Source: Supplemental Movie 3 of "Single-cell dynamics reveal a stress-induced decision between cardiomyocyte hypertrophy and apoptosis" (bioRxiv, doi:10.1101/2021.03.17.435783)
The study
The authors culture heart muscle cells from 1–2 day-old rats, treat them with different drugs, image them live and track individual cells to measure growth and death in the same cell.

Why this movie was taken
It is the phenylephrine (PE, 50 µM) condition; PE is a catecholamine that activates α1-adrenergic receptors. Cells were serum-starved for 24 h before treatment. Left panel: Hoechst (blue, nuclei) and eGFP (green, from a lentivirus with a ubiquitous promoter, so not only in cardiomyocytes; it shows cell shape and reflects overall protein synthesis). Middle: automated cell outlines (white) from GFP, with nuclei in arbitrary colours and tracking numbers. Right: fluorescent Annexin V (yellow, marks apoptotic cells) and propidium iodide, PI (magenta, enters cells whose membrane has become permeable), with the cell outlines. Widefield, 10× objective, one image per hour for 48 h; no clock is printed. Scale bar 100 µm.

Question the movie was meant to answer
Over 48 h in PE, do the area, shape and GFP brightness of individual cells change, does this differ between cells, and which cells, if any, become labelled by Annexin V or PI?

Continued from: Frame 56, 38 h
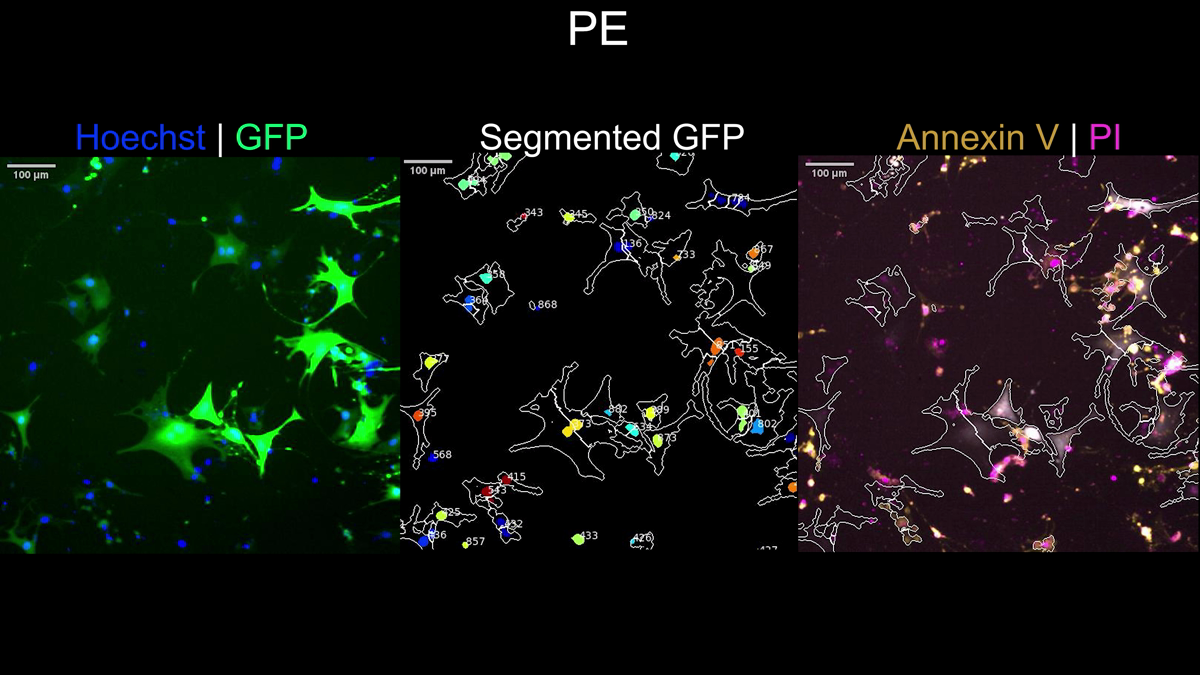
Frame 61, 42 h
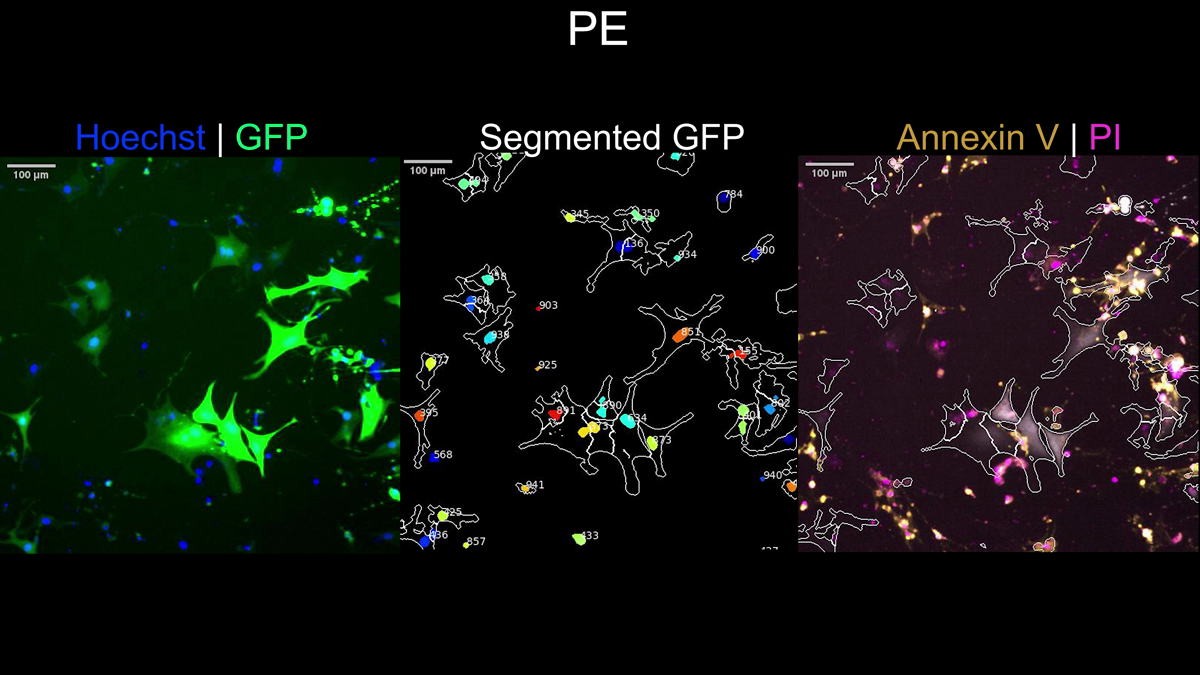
Rounding, beading and apparent death label do not always mean death here. The compact migrant beside 388 is still rounded within a web of retraction fibres at 39 h, then spreads into a broad spindle by 40 h and stays intact. Its apparent Annexin V/PI signal fades as it flattens, so that was probably GFP spillover from a thick, rounded cell. Adhesion release and re-spreading fit best; mitotic rounding is possible, but no second daughter is clear. Beside it, dim cell 389 probably does die: its body becomes ragged and its nucleus shrinks by 39 h, and Annexin V label follows from about 41 h.

The bright cell at the upper edge probably dies too: still stretched at 41 h, it collapses by 42 h into many separate GFP-filled bodies under intense Annexin V/PI signal. Spillover may contribute while the fragments hold GFP. Cell 343 has lost its outline while its label persists, supporting death.

The fan crawls off the beaded fragments and becomes a four-armed star, while the star-shaped cell elongates. The binucleate-looking cell extends a dim lower lobe. The surviving polygonal cells keep their positions; 370 continues to brighten as the largest, 358, slowly draws in its edges.

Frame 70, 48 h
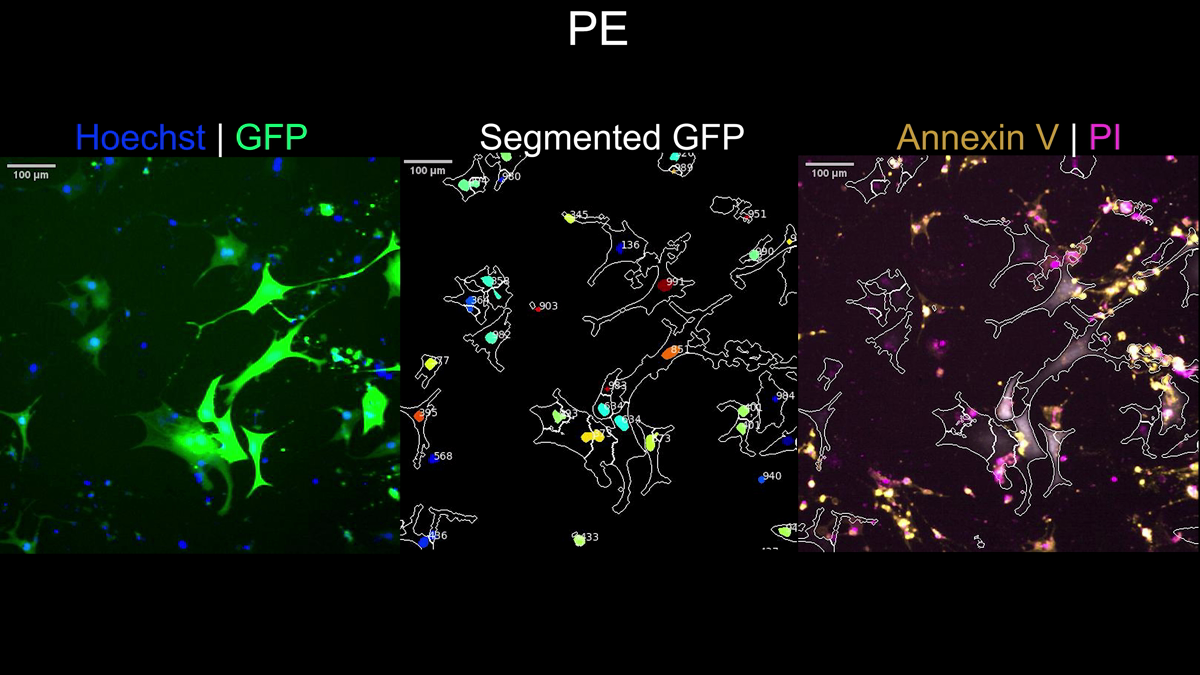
The surviving bright cells finish the movie by migrating and changing contacts. The long upper cell stretches until 44 h, then gathers its body at the end nearer the open centre by 46 h, leaving a thin tail still attached behind. Front adhesion and actomyosin contraction probably move the body before the rear releases. The four-armed cell (851) becomes a spindle, sending a long process toward the lower cluster. The migrant beside 388 pulls in its side arm and narrows but stays intact, supporting recovery after rounding.

The collapsed cell at the upper edge never re-spreads: its beads dwindle to a compact remnant by 47 h, and as GFP fades at 48 h the Annexin V/PI signal remains, confirming probable death. Dim cell 350 nearby becomes PI- and then Annexin V-positive from 44 h.

Growth, as far as GFP reports it, is clearest in stationary dim cells. From 0 to 48 h, GFP rises about 2.6-fold in cell 370, 2.8-fold in 136 and 4-fold in 395, while 364 stays flat and 358 shrinks by about a fifth. Even the brightening cells change shape little, so GFP accumulates without matching enlargement. Over 48 h, growth, motility and death were therefore strongly cell-specific. Without a myocyte marker or PE-free cells in the same field, PE's own contribution cannot be separated out here.

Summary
In other work, phenylephrine acts through α1-adrenergic receptors and Gq to raise protein synthesis and enlarge cardiomyocytes. Here, serum-starved heart cells began unequal in shape and GFP, and diverged further. The binucleate-looking cell spread to about 11,000 µm² by 7 h and, while extending and withdrawing lobes, to about 15,000 µm² by 33 h. Some stationary dim cells accumulated GFP throughout (370, 136 and 395, about 2.6- to 4-fold) with little change in shape, while others stayed flat (364) or shrank (358). Bright, probably fibroblast-like cells migrated, one crawling about 140 µm between 13 and 18 h, and kept changing contacts until 48 h. This probably reflects adhesion turnover and actomyosin contraction.

Death was scattered early and commoner after about 32 h. Cell 197 collapsed at 8 h, with Annexin V before clear PI. A cluster cell blebbed at 22 h, and two spindles beaded by 24 h, then lost their GFP by 27 h while their label stayed. Several dim cells died between 31 and 44 h, and a bright cell collapsed at 42 h. Remnants mostly stayed attached, so label accumulated to 48 h.

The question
The movie largely answers for individual cells. Area, shape and GFP clearly change, and differ between cells: compare 0, 18, 33 and 48 h. GFP and area do not move together. In adult rat cardiomyocytes, 24 h of PE likewise raised protein synthesis without changing surface area (PMC8037191), but GFP here also reflects viral expression. The binucleate-looking cell shows the clearest lasting gain in area, though its first gain includes threshold effects. The clearest Annexin V/PI-positive cells are 197, the two lower-edge spindles, 404 at 31–33 h, 343, 146 and 432 at 37–38 h, and the upper-edge cell at 42 h. Most surviving outlined cells lack convincing label. GFP spillover, lapses in outlining and changing track numbers limit certainty.

In the paper's DMSO movie, bright cells also brighten and migrate, some stationary cells gain GFP 2- to 3-fold, and labelled debris builds up. The area covered by clear GFP signal roughly doubles in PE from 2 to 48 h but rises only about 1.3-fold in DMSO. With one field each and no myocyte marker, this hints at, but cannot prove, a PE effect on cardiomyocytes.

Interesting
1. The migrant beside cell 388 rounded with beaded fibres and apparent death label at 38 h, then re-spread by 40 h and survived. Reversible adhesion loss with GFP spillover is likely; true but reversible phosphatidylserine exposure is possible. GFP-only and dye-only controls plus a caspase-3 reporter would separate them.

2. The brightest cells are often the most motile, while dim cells mostly stay put, in this field and in the DMSO one. They may be fibroblasts that transduce or express GFP better. Confidence is moderate for the pattern and low for identity. Troponin T and vimentin staining after imaging, linked back to tracks, would test it; varying virus dose would test for effects of GFP itself.

3. Remains of dead cells persist beneath or beside living ones, as with cell 404 beside cell 388 from 33 h. Neighbours might engulf them, as fibroblasts can in other work, but simple overlap is equally plausible. Confocal imaging with a pH-sensitive label on dead cells, with and without phagocytosis inhibitors, would show uptake.

